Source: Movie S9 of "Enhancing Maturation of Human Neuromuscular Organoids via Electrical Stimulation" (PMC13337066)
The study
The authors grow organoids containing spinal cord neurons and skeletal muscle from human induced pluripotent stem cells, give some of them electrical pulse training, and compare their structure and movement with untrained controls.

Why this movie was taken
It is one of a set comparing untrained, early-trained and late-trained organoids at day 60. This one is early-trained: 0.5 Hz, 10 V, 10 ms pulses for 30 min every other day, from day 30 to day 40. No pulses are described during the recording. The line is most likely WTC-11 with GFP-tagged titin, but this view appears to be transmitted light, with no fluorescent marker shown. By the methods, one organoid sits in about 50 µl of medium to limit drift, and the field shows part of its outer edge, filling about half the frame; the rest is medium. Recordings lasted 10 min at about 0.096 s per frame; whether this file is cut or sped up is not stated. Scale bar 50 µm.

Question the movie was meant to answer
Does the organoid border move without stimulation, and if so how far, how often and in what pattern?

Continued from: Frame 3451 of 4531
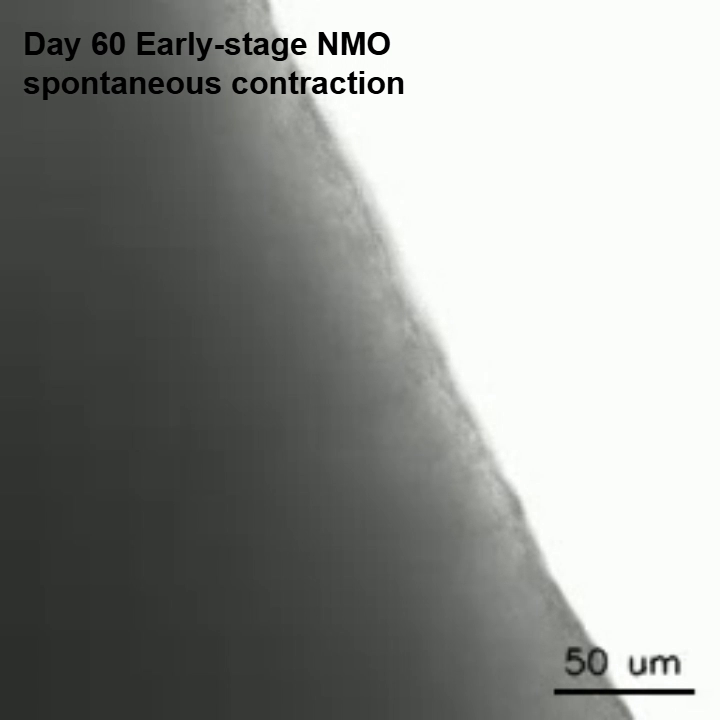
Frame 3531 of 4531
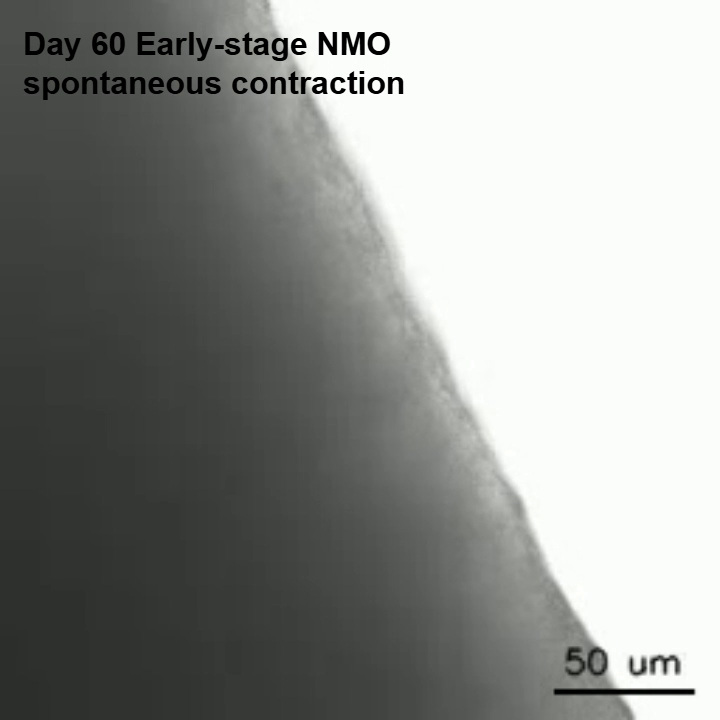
The organoid rests between bursts, and its muscle produces no resolvable contraction over about 8 s (if frames keep the recorded spacing). The margin holds its course to within about 1 µm, and the most prominent bump stays in place with its neighbours. Rim texture shifts slightly in sharpness, but the cells do not converge on any spot, so this is not evidence of local fibre shortening.

The slow outward creep would add less than 1 µm over this time, so the frames cannot show whether it continues or has stopped. Either way, most of the recovery from the third burst is over. A burst like the earlier ones took several seconds to recover and would have shown here, although brief twitches could be missed.

Only about 65 s have passed since the third burst, so this quiet fits the roughly 95 to 104 s spacing without testing it. The small inward shift that came within about a second of each earlier jump is also absent so far.

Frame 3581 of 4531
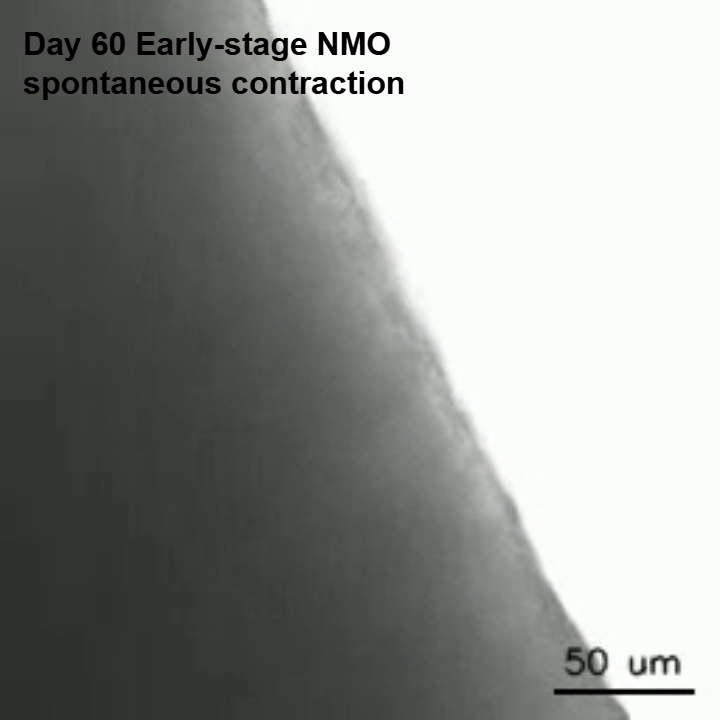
The organoid's muscle has very probably contracted a fourth time, more weakly than before, and is relaxing. The border holds still at first, then jumps inward by about 20 µm within some 0.9 s (if frames keep the recorded spacing). It is still about that far in 0.8 s later, then returns over roughly 2.5 s, slowing and ending some 3 µm short. A higher peak between the moments compared cannot be excluded.

The most prominent bump moves inward and back with its neighbours, and the margin bends little. Distant shortening therefore probably drags this rim, with displacement of the loose organoid contributing.

This burst comes only about 67 s after the third, so my support for a regular 95 to 100 s rhythm was premature. Fewer fibres may have joined because the tissue had recovered less, as in many bursting neural networks, but that is a guess. Unlike the earlier three, it shows no small inward shift just before the jump, though one shorter than a second could be missed.

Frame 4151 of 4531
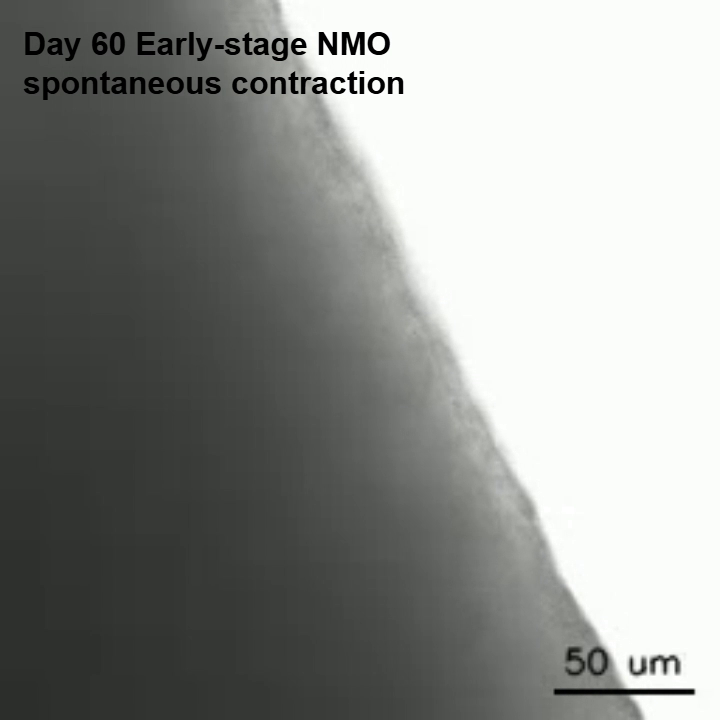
The organoid is recovering slowly from its weaker fourth contraction, with no sign of another large one. The border advances outward by about 5 to 6 µm over 55 s (if frames keep the recorded spacing), some 40 to 50% of it in the first 9 s, then creeps at a little under 0.1 µm per second. The most prominent bump travels outward with its neighbours, so much the same cells remain at the edge.

The total recovery is the smallest so far, after the smallest burst. The later creep is also the slowest: between about 15 and 55 s after each burst the border has advanced at roughly 0.22, 0.12, 0.09 and now 0.05 µm per second. Both parts therefore probably include recoil that reflects how far the tissue was strained. Slow drift or settling of the loose organoid, perhaps itself slowing, would add to this, and again carries the border about 3 µm past its pre-burst position.

About 60 s have passed since the fourth burst, still short of the 67 s minimum interval, so this quiet does not test the rhythm. Brief twitches between samples could be missed.

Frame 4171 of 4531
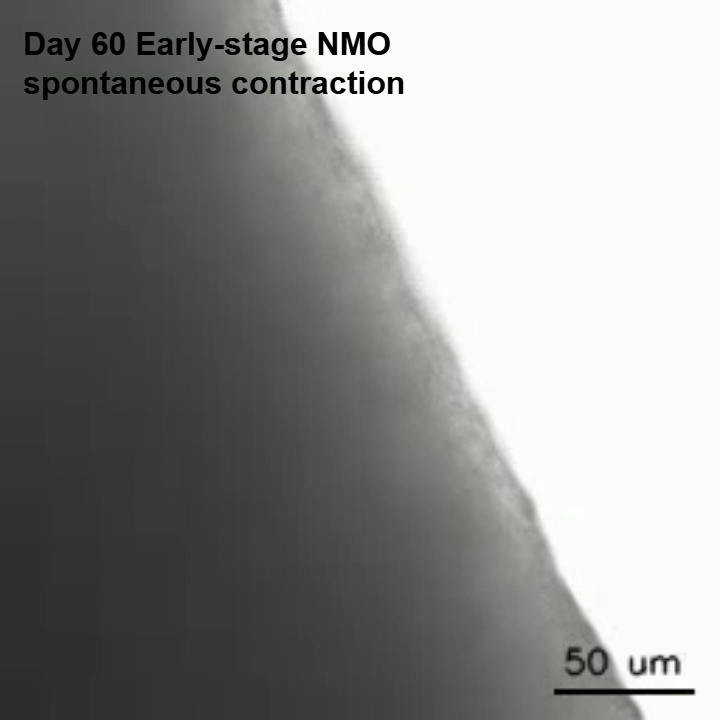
The organoid stays quiet, and its muscle produces no resolvable contraction over about 2 s (if frames keep the recorded spacing). The margin holds to within about 1 µm, and the most prominent bump keeps its place among its neighbours. Rim texture sharpens and softens without the cells moving together, which fits compression or a slight focus change better than fibre shortening.

The slow creep would add only about 0.2 µm in this time, so its continuation cannot be tested. No small inward shift like those just before the first three bursts is resolved, but its absence predicts little, because those shifts lasted only about a second and the fourth burst came without one.

The time since that burst is still only about 60 s, slightly less than the shortest interval so far. The muscle is therefore probably still between synchronous bursts, and this pause cannot distinguish a neural network recovering its excitability from muscle that is not yet ready to fire again on its own.

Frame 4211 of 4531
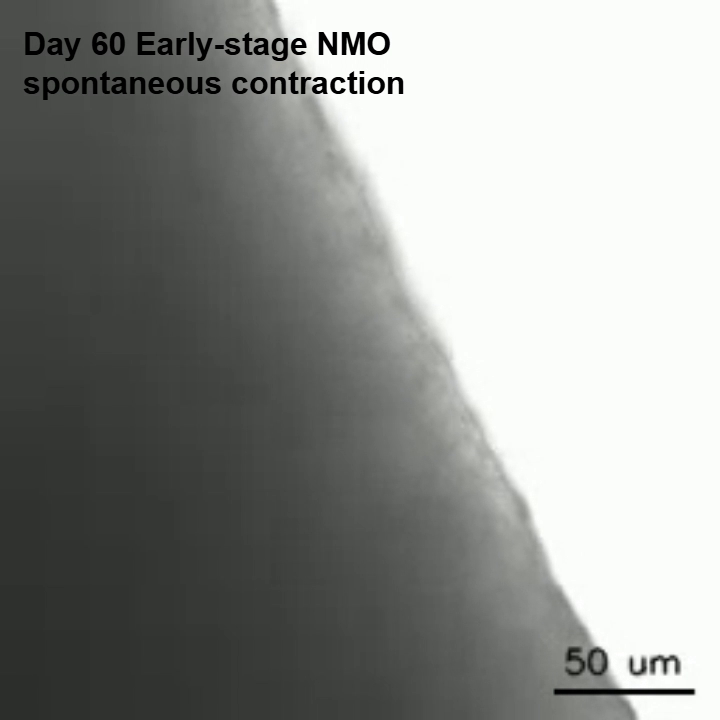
The organoid's muscle has very probably contracted a fifth time and is already nearly relaxed. The border holds still at first, then jumps inward by some 10 to 18 µm within about 0.6 s (if frames keep the recorded spacing), more along the lower margin than the upper. About half of this is recovered in the next 0.7 s and most of the rest by 1.3 s, leaving the edge some 2 µm short; a larger peak could fall between samples. The most prominent bump moves inward and returns with its neighbours, so this rim is again probably pulled from elsewhere. Cell outlines sharpen near the peak, suggesting slight rolling or a focus change.

This burst follows the fourth by only about 61 s, so 67 s was not a minimum interval. Bursts now come sooner and displace this edge less, which supports the guess that shorter recovery recruits fewer fibres. Fatigue, or a changed organoid position, could also reduce the movement.

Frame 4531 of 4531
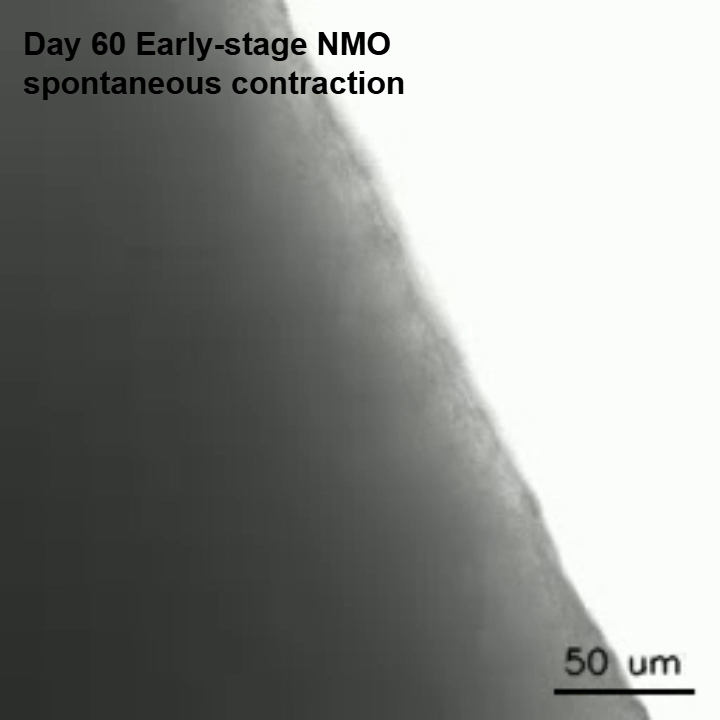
The organoid is recovering from its fifth contraction, with no sign of a sixth. Its border advances outward by about 4 µm over 31 s (if frames keep the recorded spacing), roughly half in the first 5 s and then at a little under 0.1 µm per second, ending about 2 µm beyond its pre-burst position. The most prominent bump moves with its neighbours. As before, this fits early viscoelastic rebound followed by slow drift of the loose organoid. A burst as brief as the fifth would have left the edge set back for several seconds, so a repeat is unlikely to have been missed.

The movie therefore shows five probable spontaneous bursts in about 7 min, spaced roughly 104, 95, 67 and 61 s, with edge displacement falling from about 85 to 15 µm. The muscle is thus active without pulses, probably in synchronous bursts, but not at the 0.5 Hz training rate. Motor neuron drive was not tested, and one organoid without its control cannot show what training changed.

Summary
This organoid combines human spinal cord neurons and skeletal muscle. In such tissue generally, fibres depolarise, release calcium and shorten, whether driven by motor neurons or firing on their own, and the shared matrix carries the pull to the surface. At frame spacing of 0.096 s, the border crept outward by about 10 µm in the first 70 s, at 0.2 slowing to 0.1 µm per second. Five sudden inward recoils followed, at about 75, 178, 273, 340 and 402 s. Each reached its sampled peak in roughly a second, was half recovered within about 1 to 3 s, and was probably a synchronous muscle contraction. That is slower than a single twitch of engineered human muscle, which half-relaxes in 0.1 to 0.2 s (PMC9745484), so bursts of firing or tissue recoil probably prolong it. A slower recovery of tens of seconds, larger after larger bursts, fits viscoelastic recoil of cells and matrix. In the largest bursts the margin bowed inward and slid along its length, so this rim was probably carried by shortening elsewhere. Over 435 s the resting border also advanced about 30–35 µm, with little change in outline. Neurons and fibres could not be told apart.

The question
Yes, the border moves with no pulses described. Inward displacements were about 85, 70, 45, 20 and 15 µm, with peaks near frames 777, 1857, 2841, 3545 and 4185; true peaks may have been slightly larger. Five events in 7.25 min is about 0.7 per minute, at intervals of roughly 104, 95, 67 and 61 s, so infrequent and not evenly spaced. Very brief or tiny twitches could be missed, unstated speed changes would alter rates, and whole-organoid displacement adds to distances. In the companion movies, of the same frame count, the untrained organoid's border made only two shallow inward dips of about 3–5 µm, and the late-trained organoid made one large recoil of about 20 µm. This early-trained organoid therefore moved more often and farther, but one example of each cannot show that training caused it.

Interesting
First, bursts came sooner as they displaced the edge less. Incomplete recovery may have recruited fewer fibres, or muscle may have fatigued; drift could also have changed the view. The trend is fairly clear, its cause uncertain. Longer recordings of several organoids with calcium imaging, then blocking acetylcholine receptors with curare or nerve firing with tetrodotoxin (which can also silence muscle), would help. In a related human neuron and muscle culture, curare stopped the contractions (PMC10730704).

Second, the border shifted inward by about 3–8 µm in the last second or so before each of the first three jumps, but no such shift was resolved before the fourth or fifth. This is probably the start of the contraction itself, perhaps a few fibres recruited early, rather than a separate slow movement. The smaller bursts may have had one too brief or small to resolve. Full-rate tracking with calcium imaging could show where activity begins.

Third, after every burst recovery carried the border a few micrometres past its earlier position. The untrained and late-trained borders advanced outward by a similar 30–40 µm over the same time, although the untrained one barely contracted. The advance therefore does not need bursts or training. Settling, flattening or swelling of organoids in their small drop, or drift, is more likely than lasting tissue rearrangement. Imaging whole organoids beside fixed landmarks, with myosin inhibited, would separate these.

